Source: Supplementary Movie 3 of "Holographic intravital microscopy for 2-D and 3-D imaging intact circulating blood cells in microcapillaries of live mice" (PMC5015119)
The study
The authors use label-free interferometric (quantitative phase) microscopy to image blood cells moving inside small vessels of the exteriorised mesentery of living, anaesthetised BALB/c mice. Signals that do not change over time, such as scattering from surrounding fat tissue, are subtracted so that moving cells remain.

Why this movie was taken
It is part of the basic description of the 2-D method, applied to a bloodstream with many red blood cells rather than to single cells. No injection or disease treatment is described for it. There is one panel. Colour shows dry mass density of haemoglobin in red blood cells (colour bar about 0 to 2.5 pg/µm², white low, through yellow and red to black high). The number at lower right is the total dry mass in the field of view, in pg. The dashed lines are not explained in the text. The clock runs from 0.001 to 0.500 s, 1 ms per frame (1,000 Hz). Field of view 29.2 µm × 29.2 µm; scale bar 10 µm.

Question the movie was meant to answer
How do red blood cells, and the total dry mass in view, behave over time in a capillary?

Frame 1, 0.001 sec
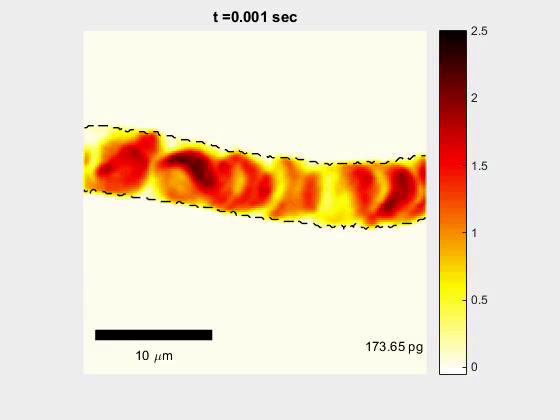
This is a mesenteric capillary, a tube of endothelium carrying red blood cells through the gut's supporting membrane. Mouse red cells have no nucleus and are packed with haemoglobin; from other work they are about 6 µm across and hold roughly 15 pg each. Their spare membrane area and flexible spectrin skeleton let them fold through vessels narrower than themselves, keeping haemoglobin close to the wall for oxygen exchange. Pressure from the heart drives the flow, and plasma fills the gaps and lubricates the wall.

The dashed lines probably trace the lumen, about 5 to 6 µm wide, so the cells must deform or tilt to pass. At this instant they form a crowded train, nearly filling the vessel. One cell has a dense curved band beside a thin region, as expected of a folded or tilted disc whose projected path through haemoglobin is longest along the band. Others appear as crescents or overlapping arcs, and paler gaps, probably plasma-rich, separate some of them. The 173.65 pg in view equals roughly eleven or twelve cells, more than can be told apart, which fits overlap in projection.

One frame cannot give flow direction or speed. The millisecond series will test how steadily cells, and therefore haemoglobin, pass through.

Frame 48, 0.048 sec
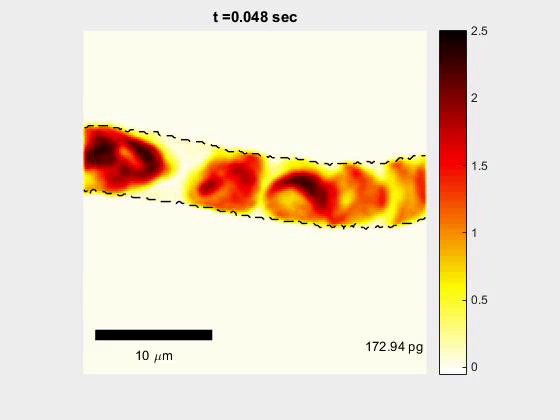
The capillary carries its red cells in single or overlapping file, and the flow direction is now clear: the folded cell has moved about 9 µm toward the vessel's dipped end in 47 ms. That is roughly 0.2 mm/s, fairly steady across the interval, a plausible capillary speed. Its dense arc and thin centre survive the trip, so the cell is carried in a nearly fixed deformed shape, presumably held by wall shear, plasma pressure and its crowded neighbours, without tumbling. The cell behind it changes its internal pattern only modestly, perhaps by turning slightly.

Total dry mass dips to about 161.5 pg near 20 ms, as dense overlapping cells leave downstream, then recovers to 172.94 pg as a very dense, taper-fronted body enters upstream. This is probably a folded red cell or two stacked ones. It starts almost touching the cell ahead and then falls behind, at nearer 0.16 to 0.17 mm/s, so about 1.5 µm of clear plasma opens between them by 48 ms. The total thus reflects uneven cell spacing, with no sign that individual cells gain or lose haemoglobin.

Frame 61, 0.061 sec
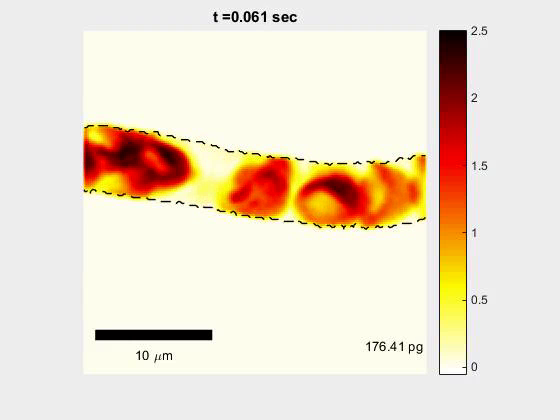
The red-cell train keeps moving downstream, but not as one rigid column. The folded cell travels about 2.5 µm in 13 ms, still near 0.2 mm/s, with its dense arc intact, whereas the front of the dense body behind advances only about 2.2 µm. The plasma-rich gap ahead of that body therefore keeps widening, by roughly 0.7 µm, so plasma probably slips past it along the wall. The slower pace may reflect greater drag on a bulky body close to the endothelium.

The dense body's front becomes blunter, while the cell ahead draws in its trailing edge and looks more compact, consistent with passive membrane bending or a slight turn. More of the dense body is now in view, over 9 µm and longer than an unstretched mouse red cell, favouring overlapping cells over one folded cell.

Dry mass dips to 172.53 pg, then rises to 176.41 pg as haemoglobin enters upstream faster than the paler leading cells carry it out.

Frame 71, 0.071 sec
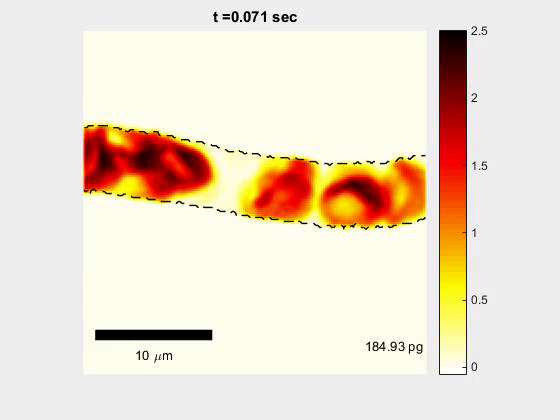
The dense red-cell body is still falling slightly behind the cells ahead: over 10 ms the folded cell and the cell behind it each advance about 2.0 µm, near 0.2 mm/s, while the dense body makes about 1.7 to 1.8 µm. The plasma-rich gap between the dense body and the cell ahead therefore goes on widening, from about 2.2 to 2.6 µm of clear plasma. The lag has now lasted tens of milliseconds, which is consistent with a sustained drag on a bulky, wall-filling body, although pressure and plasma slip cannot be seen directly.

The dense body now spans at least 11 µm, with thin pockets against both walls where its front half meets a newly entering dense curved band. This strengthens the case for closely packed, overlapping cells, with plasma or thin cell edges probably filling the pockets. The cell ahead shows a broader pale rear rim, perhaps from slight tilting or membrane trailing.

Dry mass climbs steadily from 176.41 to 184.93 pg, about half a red cell's worth, as haemoglobin-dense cells enter while a paler cell leaves downstream.

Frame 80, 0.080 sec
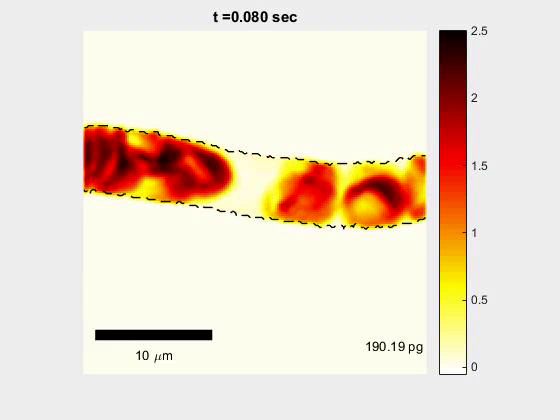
The capillary carries its red cells at nearly one pace, with the folded cell and the cell behind it advancing about 1.8 to 1.9 µm in 9 ms and the dense group about 1.6 µm, all within 0.17 to 0.22 mm/s. The plasma-rich gap ahead of the dense group still lengthens, but more slowly, reaching about 2.9 µm of clear plasma, so the lag is fading.

The dense group now extends over at least 12.7 µm. Successive curved bands enter at its rear, bowed downstream, which suggests deformed discs nested face to face, as in a rouleau, though folds in overlapping cells could look similar. The two thin pockets travel with the group, so they belong to spaces or thin edges between cells, not to the vessel wall.

Total dry mass rises to 190.19 pg, almost pausing near 74 to 77 ms before climbing faster. Entry of closely packed haemoglobin still outpaces its exit in the paler leading cell, now mostly gone.

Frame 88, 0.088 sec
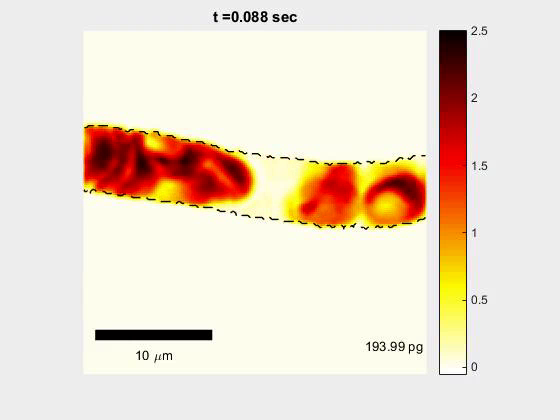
The capillary is carrying its red cells as a convoy: the folded cell, the cell behind it and the front of the dense group each advance about 1.6 to 1.8 µm in 8 ms, or roughly 0.2 to 0.23 mm/s, slightly faster than before. The plasma-rich gap now changes little, near 3 µm, so plasma and cells are moving almost together, with little net slip.

Shape changes are subtler. In the leading part of the dense group, a thin oblique stripe lengthens toward the front, probably a dimple or fold between thicker rims as the cell bends or tilts. The nested bands behind it keep their order as they travel in, with only small changes of outline, so the packed cells ride together without much sliding.

Dry mass rises quickly from 190.19 to 192.81 pg by 83 ms, stalls until 86 ms, then climbs again to 193.99 pg. The last of the paler cell leaves and the folded cell's haemoglobin-rich front reaches the exit, so outflow briefly matches inflow before dense material entering upstream gains again.

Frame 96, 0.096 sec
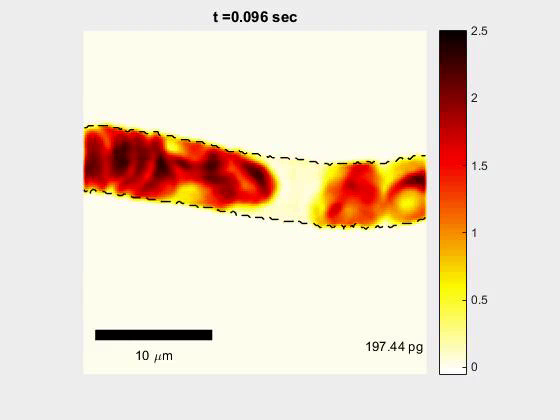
The capillary keeps its red cells moving as a convoy: the folded cell, the cell behind it and the dense group each advance about 1.9 µm in 8 ms, near 0.24 mm/s, so flow is quickening. The plasma-rich gap stays close to 3 µm, so that plasma is probably carried along as a bolus between cells.

The curved bands within the dense group travel together and stay distinct, which supports closely nested cells. A thinner, curved stripe enters behind them, probably a dimple or the border with the next cell. The leading cell's nose narrows slightly, with its oblique fold intact, suggesting gentle bending.

Dry mass climbs from 193.99 to 197.28 pg by 93 ms, then levels off near 197.5 pg. Packed haemoglobin entering outweighs the folded cell's loss until its dense arc exits and the thinner stripe enters.

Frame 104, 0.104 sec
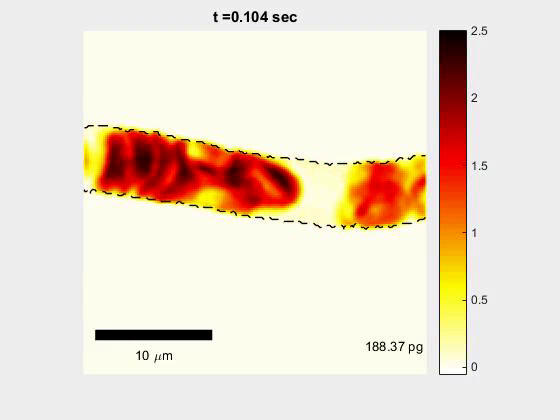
The capillary's packed red-cell group has fully arrived, and its end comes into view: a steep, almost flat rear face clears the upstream edge by about 100 ms, followed by a plasma-rich gap. The group is about 17 µm long, far beyond one mouse red cell, so it must be a multicellular train. Its tapered nose and blunt tail fit passive shaping by flow, and its unchanged bands support close nesting. The curved stripe near the rear is followed by only one more dense band, so it probably separates the last nested cells or marks a fold in the final one.

The group and the cell ahead both advance about 2.2 µm in 8 ms, or 0.27 mm/s. This mild acceleration could reflect the cardiac pulse or changing resistance downstream; so short a record cannot decide.

Dry mass falls from 197.44 to 188.37 pg, fastest after 99 ms, as the folded cell leaves and plasma replaces haemoglobin upstream. The loss eases in the last millisecond as faint material, perhaps the next cell's thin edge, enters.

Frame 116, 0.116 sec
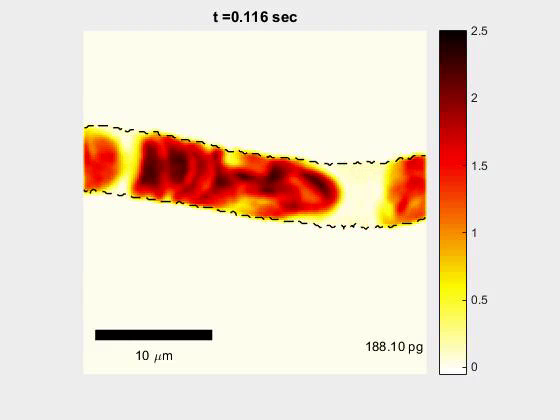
The capillary is exchanging one red cell for another at almost equal rates. A moderately dense cell enters behind the packed group, while the cell ahead is carried about halfway out. Total dry mass therefore stays within about 0.9 pg, dipping to 187.82 pg, creeping to 188.67 pg and ending at 188.10 pg. The faint material I noted upstream was indeed this new cell's edge. Its smoothly rounded front suggests a bullet-like shape produced by flow, and plasma probably fills the roughly 1 to 1.5 µm gap before it.

With the whole packed group in view, it holds about 143 pg, roughly nine cells at the 16.4 pg measured for healthy mouse red cells [PMC4650620]. Its nose and the cell ahead each move about 3.3 µm in 12 ms, near 0.27 mm/s, so the earlier mild acceleration persists. The group's tail advances nearer 3.0 µm, implying a slight stretch, though this is close to measurement error. The nose tapers further and the lower thin pocket lengthens and partly fills, consistent with passive bending or sliding of the leading cells. The nested bands behind hold their pattern, so deformation is concentrated at the front.

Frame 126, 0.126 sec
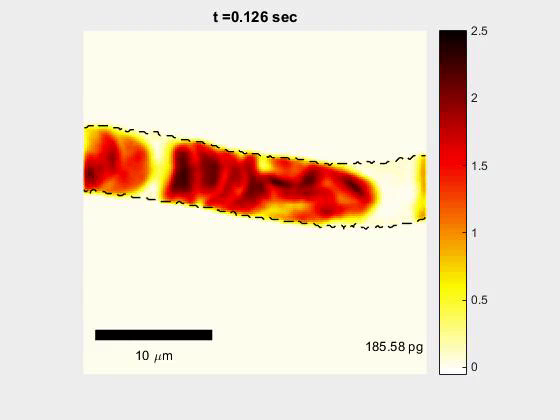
The capillary's red cells keep speeding up gently, moving at about 0.27 to 0.31 mm/s with the field as a whole near 0.28. The packed group's nose advances about 3.1 µm in 10 ms, while its nested rear bands and tail, and the cell following, advance nearer 2.7 µm. This repeats the small difference seen before, and the group is now about 18 µm long instead of 17.5, making a slight stretch more credible. The oblique fold in the leading cell becomes less distinct and the lower thin pocket lengthens while the rear bands keep their pattern. The loosely packed front therefore probably yields to flow, while the tightly nested cells behind brace one another.

The following cell keeps its rounded front and a gap of just over 1 µm. Curved, denser bands now enter behind that front, either folds in this cell or a second cell nested against it.

Dry mass falls from 188.10 to 185.56 pg by 124 ms, then holds at 185.58 pg. The exit of the cell ahead slightly outweighs entry upstream until only its thin trailing edge remains and denser haemoglobin arrives.

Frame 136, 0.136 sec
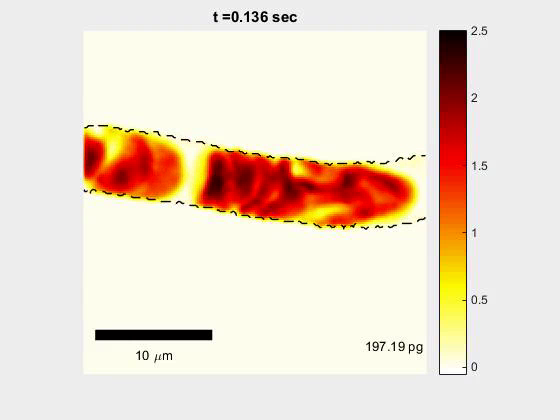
The capillary now fills without losing cells, because the last thin edge of the cell ahead leaves by about 129 ms and only plasma occupies the exit. Total dry mass bottoms at 184.92 pg near 128 ms, then climbs to 197.19 pg. With almost no outflow, that climb measures haemoglobin delivery directly: about 1.7 pg per ms, or roughly one typical mouse red cell every 9 ms. At that rate, the body I called the following cell probably holds two or more overlapping cells, favouring nesting over simple folds for its dense bands.

A thin oblique zone enters behind it, followed by another dense body; this is probably a tilted boundary between cells, though a dimple could look similar.

The packed group's nose advances about 3.3 µm and its tail about 2.9 µm, so the slight stretch continues. The dense band along the nose fades while the rear bands persist, consistent with a flexible leading cell turning or unfolding ahead of a firmer stack.

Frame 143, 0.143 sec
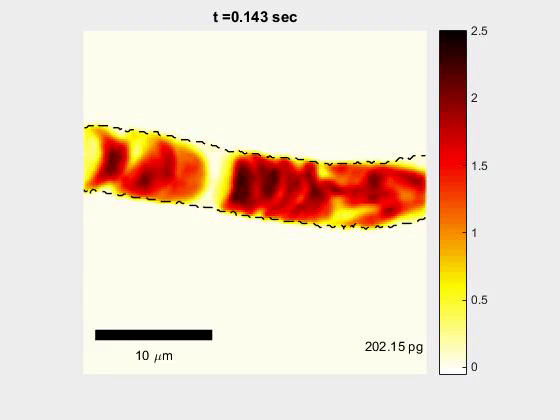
The capillary passes its peak red-cell load for this record so far and begins a slight net loss. Total dry mass rises about 2.2 pg per ms while only inflow operates. It then slows as the packed group's nose reaches the exit near 139 ms, peaks around 203.22 pg near 141 ms, and slips to 202.15 pg.

Upstream, the second dense body comes fully into view as a short, separate cell. Its rear face is concave, with thin flanks trailing along both walls, and paler material follows. This resembles the parachute shape known from other capillaries, in which flow pushes the cell's centre ahead of its wall-dragged rim, though an edge-on biconcave disc could look similar. The oblique pale zone ahead of it travels along intact, favouring a cell boundary over a dimple.

The following cells and the packed group advance about 2.0 to 2.1 µm in 7 ms, near 0.3 mm/s, so flow is still quickening slightly. Further stretch of the group can no longer be tested end to end.

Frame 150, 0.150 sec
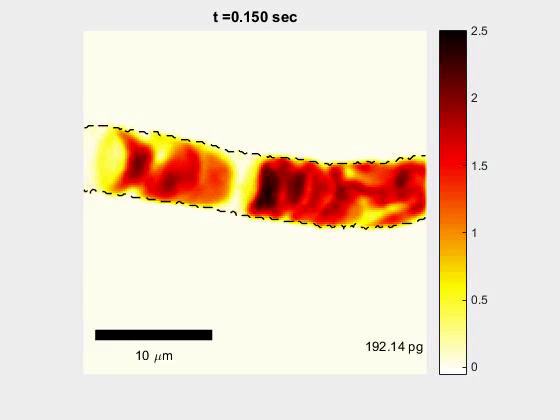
The capillary is now losing red cells faster than it receives them, as the packed group drains downstream and plasma takes over at the entrance. Total dry mass falls from 202.15 to 192.14 pg, about two-thirds of a typical mouse red cell. The loss steepens from roughly 1.3 to 1.7 pg per ms as inflow shrinks to thin material and then stops; that final rate approximates haemoglobin outflow alone.

The paler material upstream proves to be a bounded, rounded cap attached to the concave-backed cell, with clear plasma behind it. It may be the open mouth or thin rim of a cup-shaped cell seen obliquely, which modestly favours the parachute reading, although a thin overlapping cell could look similar.

The packed group's tail and the concave-backed cell advance about 2.1 µm in 7 ms, near 0.3 mm/s. The leading following cell's nose becomes blunter, probably from slight bending or turning, while the plasma gap ahead stays about 1.5 µm.

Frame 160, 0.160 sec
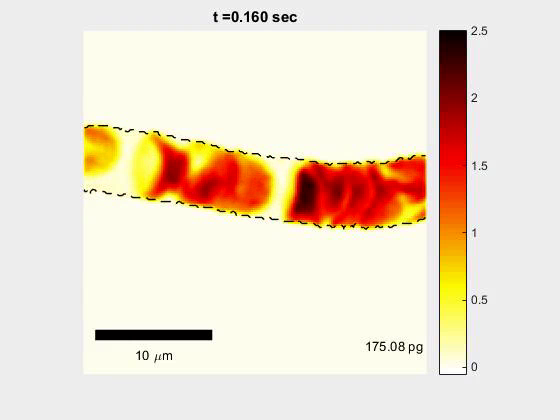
The capillary continues to drain its packed red-cell group, but a new cell begins to offset the loss. Total dry mass falls from 192.14 to 175.08 pg, a little more than one typical mouse red cell. The fall is fastest at about 2.4 pg per ms until 152 ms, so haemoglobin outflow had not yet peaked when I estimated it from the earlier 1.7. It eases to about 1.3 pg per ms as the new cell enters and the group's thinner pockets reach the exit.

The new cell has a rounded front and hugs one wall, leaving plasma along the other. Such off-centre, slipper-like positions are known from other capillaries, though a tilted cell entering obliquely could look similar.

The group's tail and the following cells advance about 3.3 µm in 10 ms and the concave-backed cell and pale cap about 3.0 µm, or 0.30 to 0.33 mm/s. The cap stays attached to the concave-backed cell with little change. Together they hold roughly 27 pg, well above the 16.4 ± 3.5 pg of a typical mouse red cell [PMC4650620], so a nested partner is now at least as likely as one cup-shaped cell, although overlap with the cell ahead blurs that figure.

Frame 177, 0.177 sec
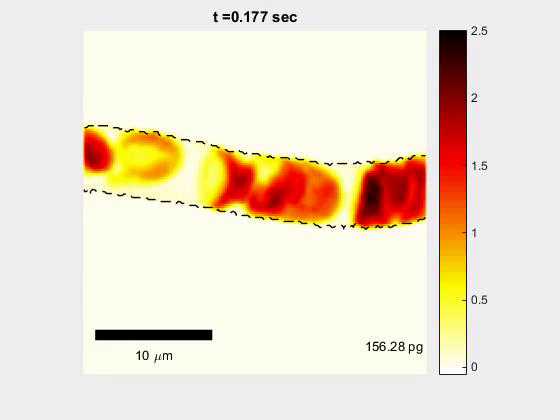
The capillary is running down its red-cell load as the packed group leaves, and dry mass falls from 175.08 to 156.28 pg, lowest so far and a loss of a little over one typical mouse red cell. Loss is fastest between 166 and 169 ms, at about 1.8 pg per ms, when only thin material enters, then slows once a dense cell appears near 171 ms.

The new pale cell now shows a thin centre inside a thicker oval rim, about 5.4 by 4.3 µm. That is a biconcave disc seen nearly face-on, with a mass roughly right for one cell, which weakens my earlier slipper reading even though it stays off-centre. The compact dense cell behind follows the same wall and is probably tilted edge-on or folded, since haemoglobin path length depends on orientation.

The group's tail, the following cells and the cap advance 5.7 to 6 µm in 17 ms, about 0.34 mm/s, so flow quickens slightly. The following cells keep their overall length, but the notch by the wall between two of them deepens, supporting separate cells.

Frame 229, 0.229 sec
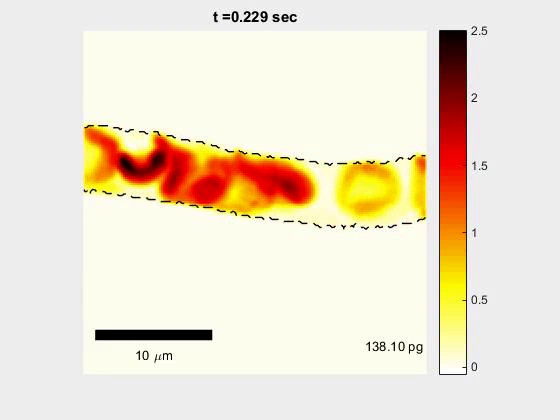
The capillary swaps one red-cell train for another, and the "compact dense cell" I noted upstream proves to be the leading part of a new, overlapping train, about 20 µm of which is already in view. The old packed group is gone by about 194 ms, and the concave-backed cell is mostly out, still carrying its cap. Dry mass falls from 156.28 to 141.73 pg, rebounds to about 150.2 pg by 207 ms as dense cells enter, then slips to 138.10 pg.

The lone disc averages about 0.36 mm/s, while the train's nose moves nearer 0.33, so the plasma gap between them widens to almost 2 µm. A cell that fills less of the lumen probably rides faster central plasma, whereas a crowded train meets more wall drag. The disc also becomes rounder, perhaps by tilting, while its mass holds steady at about 17 to 18 pg, right for one mouse red cell. The train's nose moves off the wall toward mid-lumen.

Behind the train's leading cells, a very dense U-shaped cell opens onto a plasma-rich pocket at one wall. It is probably folded, or a cup seen side-on.

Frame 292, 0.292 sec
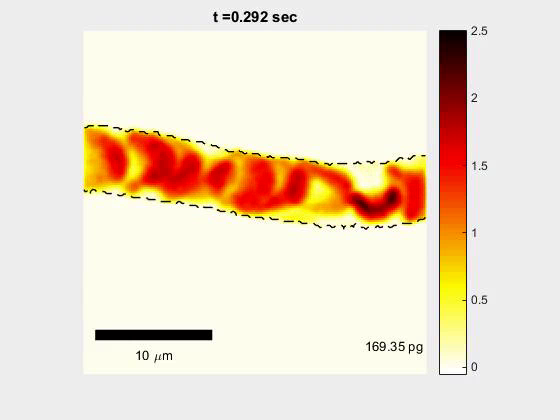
The capillary refills with red cells and then settles into a near-balanced through-flow, because a long, continuous train occupies both entrance and exit. Total dry mass climbs from 138.10 to 168.82 pg by 261 ms, about two typical cells' worth, while only the lone disc and plasma leave for most of that time. It then edges up to about 173 pg near 276 ms and returns to 169.35 pg as the train's dense nose exits.

Closely packed cells keep entering behind the U-shaped cell, making the train at least 40 µm long, with only narrow pale breaks. The U-shaped cell travels about 20 µm at a steady 0.32 mm/s, its mouth and plasma pocket still facing the same wall. That sideways opening suits a fold better than a rear-facing parachute. It does not tumble, probably because its neighbours brace it, although membrane circulation would be invisible here. The train's nose initially pulls slightly ahead of this cell, and its gap to the disc stops widening, so the disc's speed advantage was brief.

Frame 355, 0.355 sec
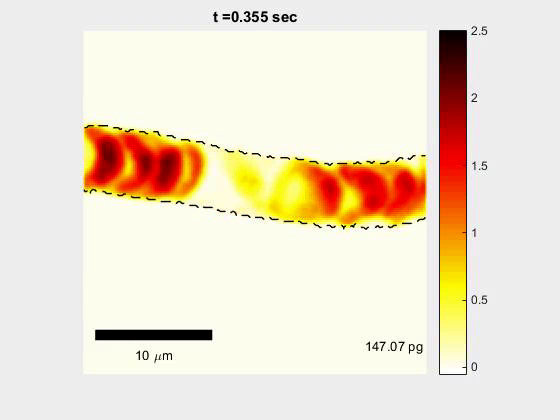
The capillary sees off its long red-cell train and takes in another, with a mostly plasma-filled gap between them. Dry mass falls from 169.35 to about 142 pg by 319 ms, nearly two typical cells, as the U-shaped cell leaves while thin material enters. It then recovers to between about 145 and 149 pg as the new train's inflow offsets the old train's outflow.

The old train's last unit pairs a downstream-bowed dense arc with a pale, ring-like rear, together near 6 µm. This resembles the earlier concave-backed cell with its cap. The pair holds roughly 30 pg, closer to two mouse red cells than one, so two nested cells are more likely than a single cup. A faint wedge follows with about 5 pg, a third of a red cell, probably too much for one platelet; a thin, partly hidden cell edge is a better guess.

The old train's rear slows slightly, to about 0.28 mm/s, while the new nose manages roughly 0.25, widening the gap by nearly 1 µm. The new train's dense, nested bands probably mark closely stacked, flow-bent cells, whose wall drag may explain the lag.

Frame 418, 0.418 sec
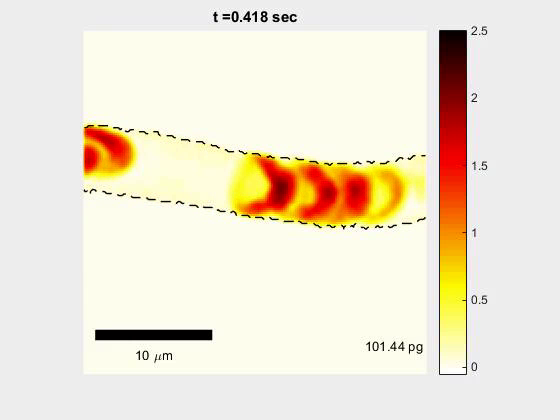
The capillary empties into its lowest red-cell load so far, then begins to refill. Total dry mass falls from 147.07 to about 90 pg at 401 ms, nearly four typical cells' worth, because the old train leaves and only plasma enters behind the new one. It recovers to 101.44 pg as a folded or tilted cell enters along one wall. The intervening plasma gap is about 8 µm, the longest yet, so oxygen delivery is patchy on this timescale.

The new train loosens as it travels: its nose moves about 17 µm but its rear dense band nearer 15 µm, and the pale spaces between bands widen. These cells therefore slide apart rather than moving as a fixed stack. The upstream-facing cavity and thin rim at the rear persist, but with the band ahead they hold roughly 32 pg, so this cup-like end probably contains two nested cells.

Flow eases toward 0.24 to 0.25 mm/s. Anaesthetised mice in other work have a heartbeat about every 210 to 250 ms and a breath every 330 to 400 ms [PMC8222234]. This single slow rise and fall shows no second peak at a heartbeat's interval, so breathing or changing network resistance fits better than the cardiac pulse, without excluding it.

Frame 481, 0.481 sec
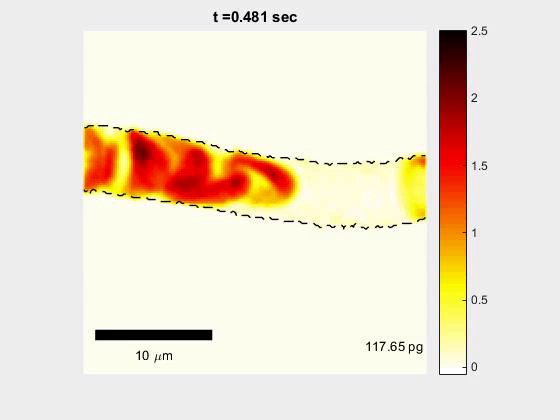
The capillary's flow eases further, from about 0.24 to 0.20 mm/s, and has not yet levelled off. The new train's nose advances nearly 14 µm in 63 ms, while the old train's rear makes slightly more, so the plasma gap lengthens from about 8 to 9 µm by 450 ms and then changes little.

The new train packs differently from the coaxial cups leaving ahead. Its folded leading cell arches along one wall, while a dense cell tucks beneath it along the other, leaving a notch between them. This resembles the staggered "zipper" files of slipper-shaped cells known from other capillaries, although folds in projection could mimic it. The pattern persists as the nose shifts modestly toward mid-lumen. The group ends after about 14 µm in a blunt rear face, with a narrow pale break before the next cell.

Dry mass climbs from 101.44 to about 124 pg near 460 ms, then falls to 117.65 pg as the pale break enters and the old train's last cup leaves, its thin rear rim intact.

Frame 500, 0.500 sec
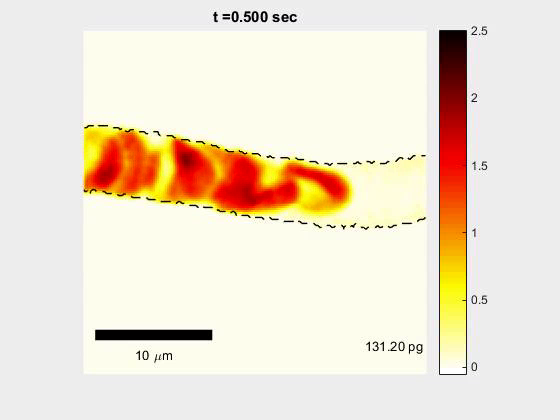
The capillary refills from upstream as the old train's last cup clears the exit by about 491 to 494 ms. Total dry mass rises from 117.65 to 131.20 pg, almost one typical cell's worth. With only plasma leaving at the end, inflow is about 0.7 pg per ms, less than half the 1.7 measured earlier, reflecting slower flow and looser packing.

The new group's nose advances about 4.6 µm in 19 ms, near 0.24 mm/s, but its blunt rear moves only about 3.7 µm, near 0.2 mm/s. The staggered front cells therefore probably slide forward along one another, while the wall-spanning rear cell meets more drag. The cells behind show nested arcs bowed downstream and a paler hollow upstream, again suggesting cups.

Over half a second, the load ranged from about 90 to 203 pg. Cell entry, exit and spacing explain this swing, with no sign of haemoglobin changing within cells.

